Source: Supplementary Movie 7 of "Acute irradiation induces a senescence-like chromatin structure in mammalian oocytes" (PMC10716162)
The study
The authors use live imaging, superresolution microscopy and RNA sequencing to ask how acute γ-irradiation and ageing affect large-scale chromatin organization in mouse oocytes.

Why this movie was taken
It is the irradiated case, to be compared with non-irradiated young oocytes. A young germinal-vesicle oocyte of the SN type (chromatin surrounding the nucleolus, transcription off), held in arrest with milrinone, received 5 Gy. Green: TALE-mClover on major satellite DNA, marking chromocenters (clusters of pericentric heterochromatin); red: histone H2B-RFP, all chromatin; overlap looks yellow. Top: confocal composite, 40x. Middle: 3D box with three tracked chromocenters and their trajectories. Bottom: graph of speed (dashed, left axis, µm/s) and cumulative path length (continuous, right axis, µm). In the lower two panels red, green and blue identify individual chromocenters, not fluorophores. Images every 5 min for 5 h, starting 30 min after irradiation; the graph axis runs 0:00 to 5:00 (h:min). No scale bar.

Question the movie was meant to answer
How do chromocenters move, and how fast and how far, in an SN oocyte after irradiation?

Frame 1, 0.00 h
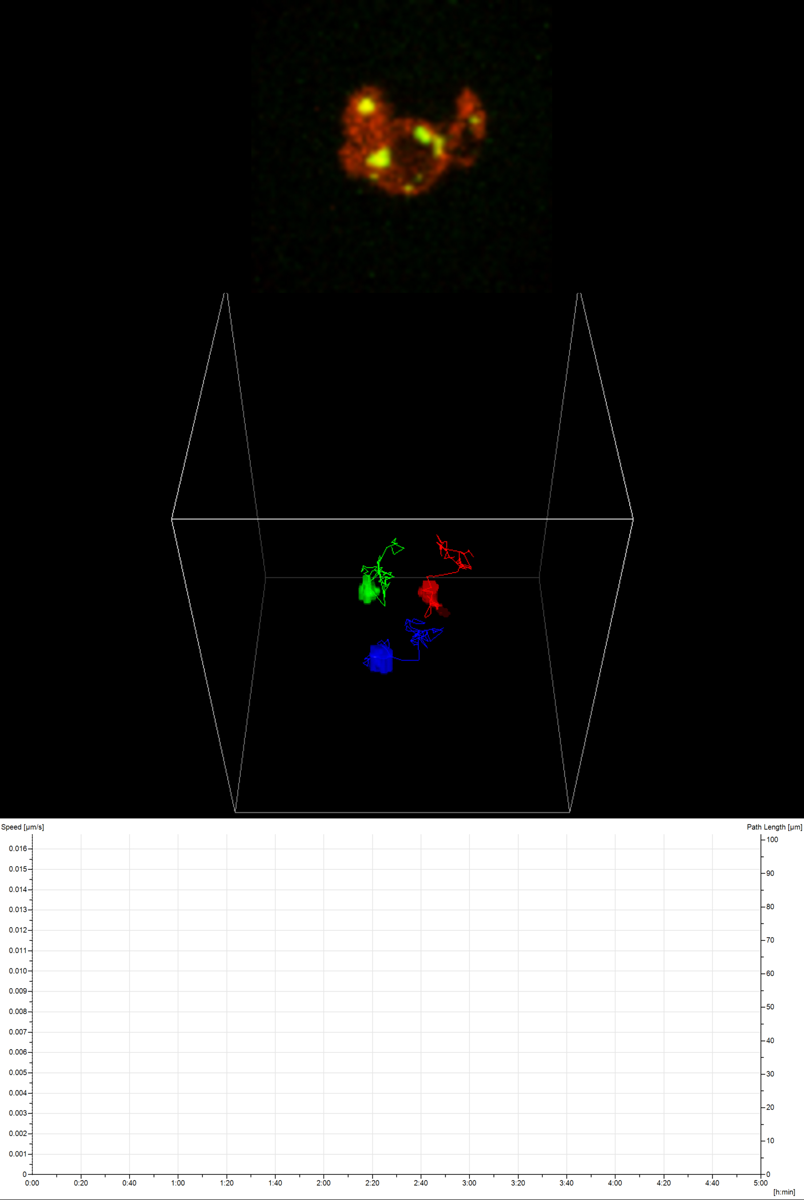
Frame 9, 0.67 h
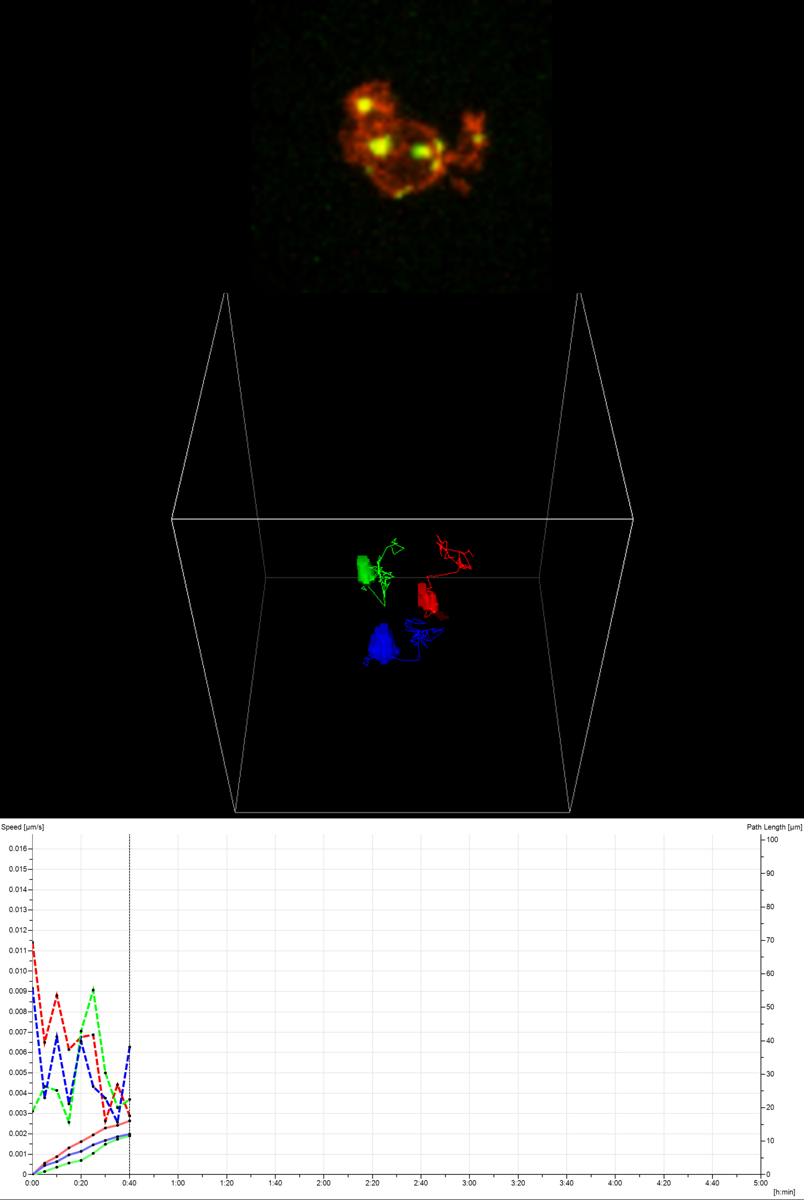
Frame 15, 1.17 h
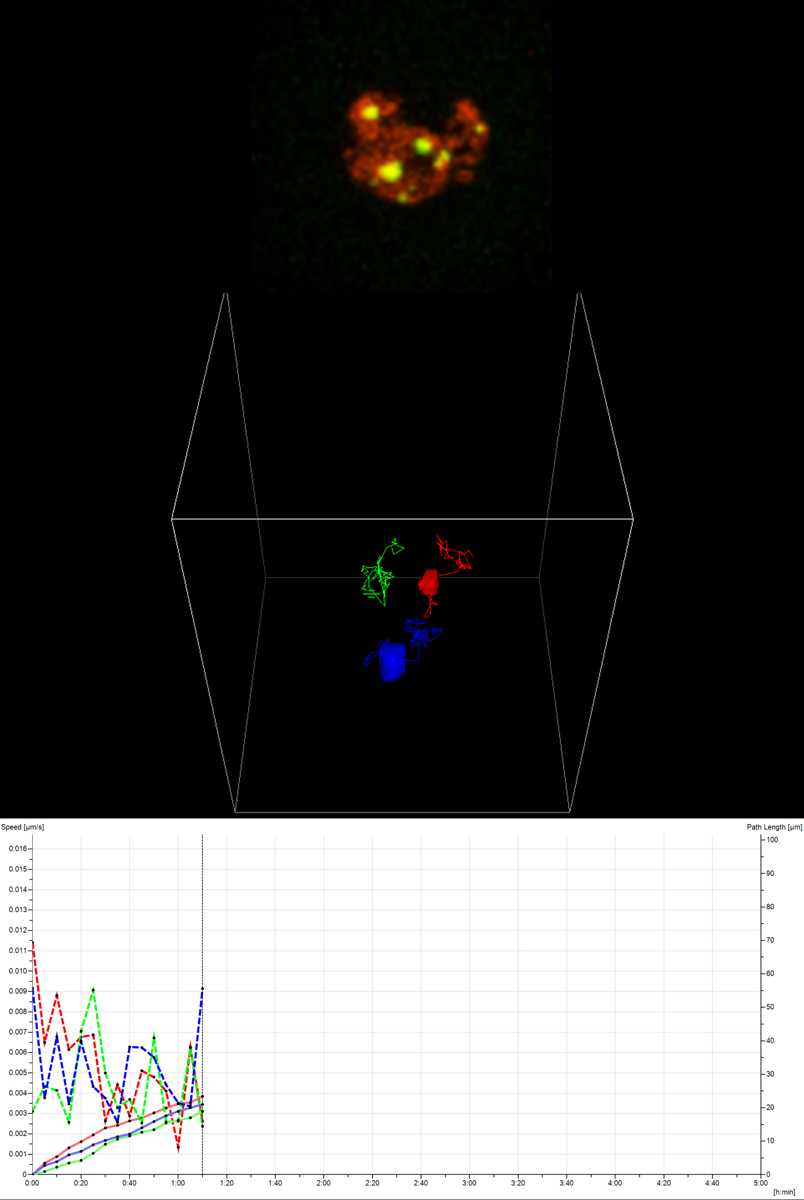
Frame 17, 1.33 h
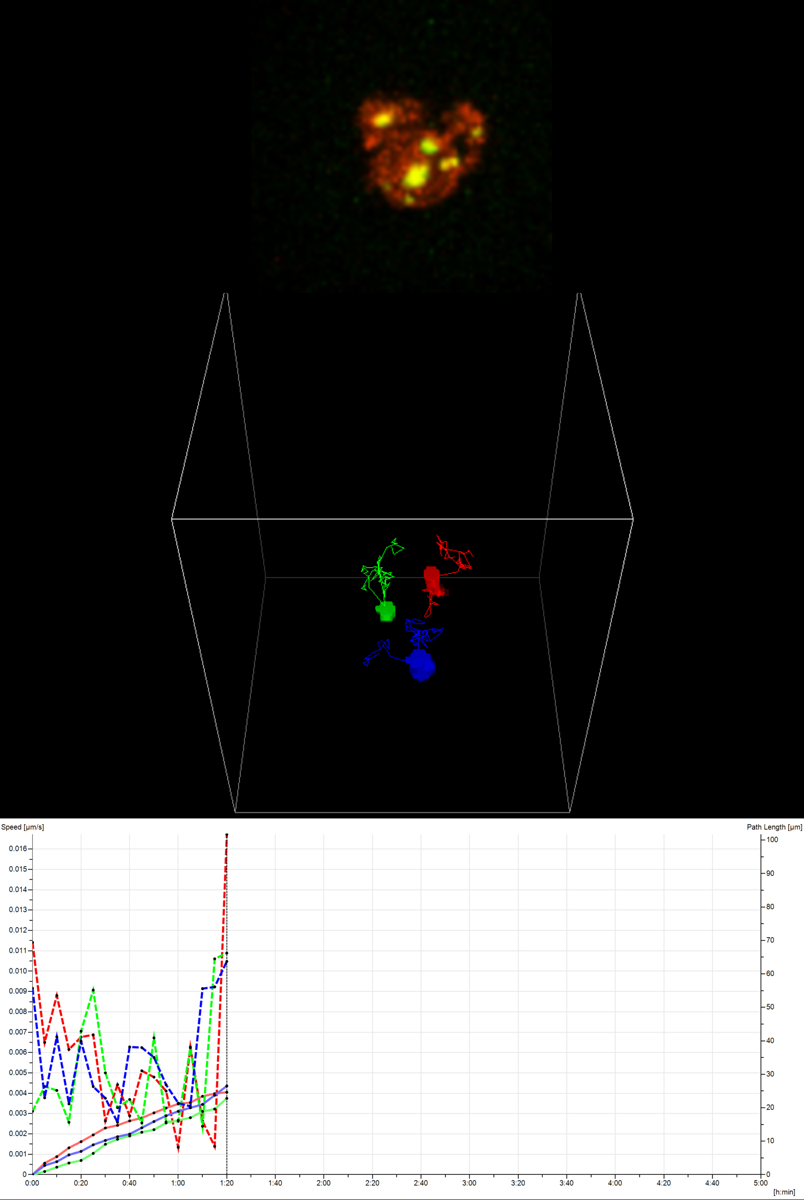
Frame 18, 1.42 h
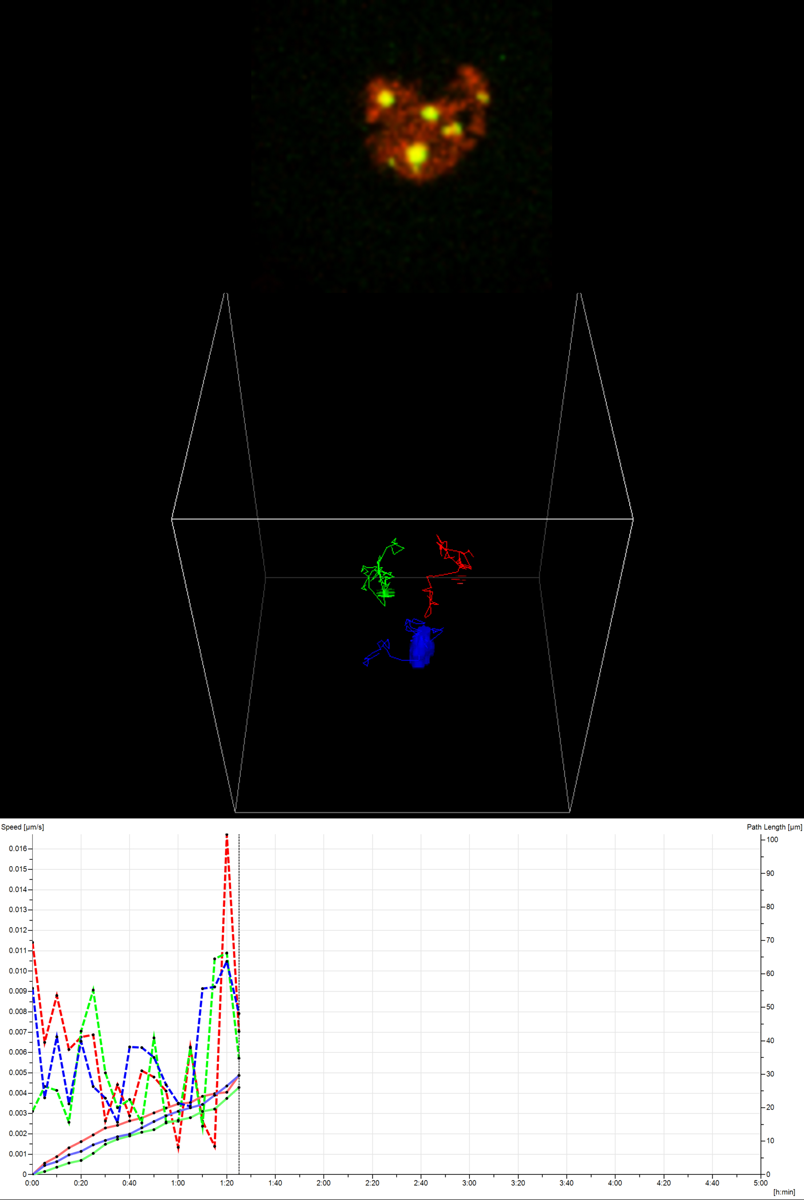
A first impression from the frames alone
Chromocenter mobility after 5 Gy is high and sustained, but much of it is shared motion of the whole chromatin-nucleolus unit. Plotted paths rise almost steadily to about 91-102 µm in 5 h (mean 0.005-0.006 µm/s), although net in-plane displacement is only a few µm. The large foci, the nucleolar outline and the lobes often shift together. My earlier estimate was that 55-60% of squared in-plane motion is common, against about a third for independent foci. The companion non-irradiated oocyte, as noted earlier, had plotted paths of about 55-70 µm and kept its orientation. If irradiation raises mobility, the change may therefore lie in nuclear or nucleolar agitation or anchoring rather than in loosened pericentric heterochromatin. Only one oocyte per condition is shown.

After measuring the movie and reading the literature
Irradiated egg chromatin moves partly as one body
In one irradiated mouse egg cell, about two thirds of the five-minute motion of its bright heterochromatin spots is the whole chromatin body shifting and turning, but untreated eggs share motion too, and what set this egg apart from two untreated ones was slower rearrangement of spots relative to that body.

Two limits come first. There is one irradiated live oocyte, and projections cannot show turning out of the image plane; neither replicate irradiated oocytes nor 3D registration could be tested. And a second untreated SN oocyte spoke against the idea that fast whole-body shaking marks irradiation.

In this kind of oocyte the pericentric heterochromatin sits on and around the nucleolus, so a chromocenter may be riding on a moving body. The plotted paths are as described, about 90-101 µm against 54-70 µm in the companion control, with net in-plane displacement of only 4.5-9 µm. Common translation makes up 54-59% of squared five-minute motion against a null of 25-34%, and subtracting H2B translation and rotation removes 65%. Corrected for the number of foci the shared part is about 39%; one jump supplies much of it, and it is almost absent in the last third.

Sharing is found in 3 of 3 unirradiated movies. Compared with the companion control, rigid subtraction removes about 80% of the five-minute excess (74% without the jump), so over that interval the reader's suggestion fits this pair. Over 30-60 minutes it does not: motion relative to the body carries over half the excess.

Untreated Movie 2 sharpens this. Its five-minute MSD, 2.26 µm2, and unit translation match the irradiated oocyte, so fast motion separates it from only 1 of 2 untreated SN oocytes. Slow residual motion separates it from both: 3.60 µm2 at 30 minutes against 1.08 and 1.99. In-plane turning is also larger than in both. The slow difference suits the authors' account of relocation around the nucleolus, unless it is tilt seen in projection. A detached control spot moved as fast as any irradiated focus, so attachment matters within an oocyte too.

Measurement may add to the published contrast: a 2 µm z step, and equal-speed runs in 2 of 5 control tracks but 0 of 3 irradiated tracks, as gap filling might give.

The paper reports the rise with 10-11 oocytes per group; I found no drift correction or unit/relative split in the text read, Fig 3 or the supplement. Nuclear agitation by cytoplasmic stirring, with centroid-corrected tracks, is already known in mouse oocytes. What remains is a caution about path length as a measure. Cause is untested; the deciding step is to register the existing 3D stacks and compare by oocyte.

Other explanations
1. Chromocenters relocate or detach more (authors). For: foci-only rigid residual at 60 min 10.6 µm2 irradiated v 1.4 (Movie 6) and 0.6 (Movie 2 rim foci), so 1 irradiated exceeds 2 of 2 untreated SN oocytes; group difference in 10 v 11 oocytes. Against: 5-min H2B residual 0.65 lies between 0.51 and 0.87; projection turning not excluded; Movie 2 rim foci chosen by me. Probability that it adds materially to slow motion: 0.6.
2. Oocyte-to-oocyte variation. For: untreated Movie 2 has 5-min MSD 2.26 µm2, ICC 0.46 and 2D path 68-84 µm when scaled from 2 h to 5 h, equal to or above the irradiated oocyte. Against: Fig 3d means differ strongly, though each chromocenter is a point and foci in one oocyte are not independent. Probability that it explains a sizeable part of the fast-motion contrast: 0.5.
3. Stage or whole-oocyte drift. For: no drift correction in the Methods passages read. Against: unit steps mildly anti-persistent (-0.15 to -0.24). Dominates: 0.2.
4. Measurement. z step 2 µm. Runs of equal speed in control red and blue tracks, 11 of 36 readable pairs (other three control tracks 2 of 80; irradiated 0 of 80), as straight-line gap filling would give; this would shorten control paths. Gap filling is inferred, and only part of each curve could be read. Contributes: 0.5; explains all: 0.05.

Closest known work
Nearest, opened: PMC9424315 (passages): cytoplasmic stirring agitates the mouse oocyte nucleus and, citing earlier work, raises nucleolus mobility; long 3D droplet tracks were corrected by the nucleus centroid. Same: shared agitation and the needed correction. Differs: speckles, no irradiation or chromocenters. Left as new: only a unit/relative split of published chromocenter paths, in 1 irradiated and 2 untreated SN oocytes.
PMC10716162 (source, passages opened): same movie and path result, no such split found.
PMC3961414 (passages opened): radiation damage foci in human cells move ~0.7 µm2/h; smaller scale, somatic cells, damage foci.
PMC7054987 (abstract only): active diffusion centres large objects in mouse oocytes.
PMC5869915 (abstract only): damaged-DNA mobility and cytoskeletal forces.

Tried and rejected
Nuclear outline from faint background: only a broad glow. Cumulative path curves read by colour: failed, lines cross; discarded. Speed curves by dot colour: 38-42 of 61 points per irradiated track (26-49 in control), used for the equal-speed check only. 3D-panel centroids: contaminated by static trajectory lines. Tracks 1 and 5 in Movie 7 swapped and were repaired by brightness. Control foci 1 and 2 jumped and were dropped; detached control focus 6 (residual 2.26 µm2, as fast as any irradiated focus) was left out of the nucleolar comparison, which lowers the control. Movie 2 foci 1 and 4 (largest residuals) were left out of its rim set; all-focus values are also given.

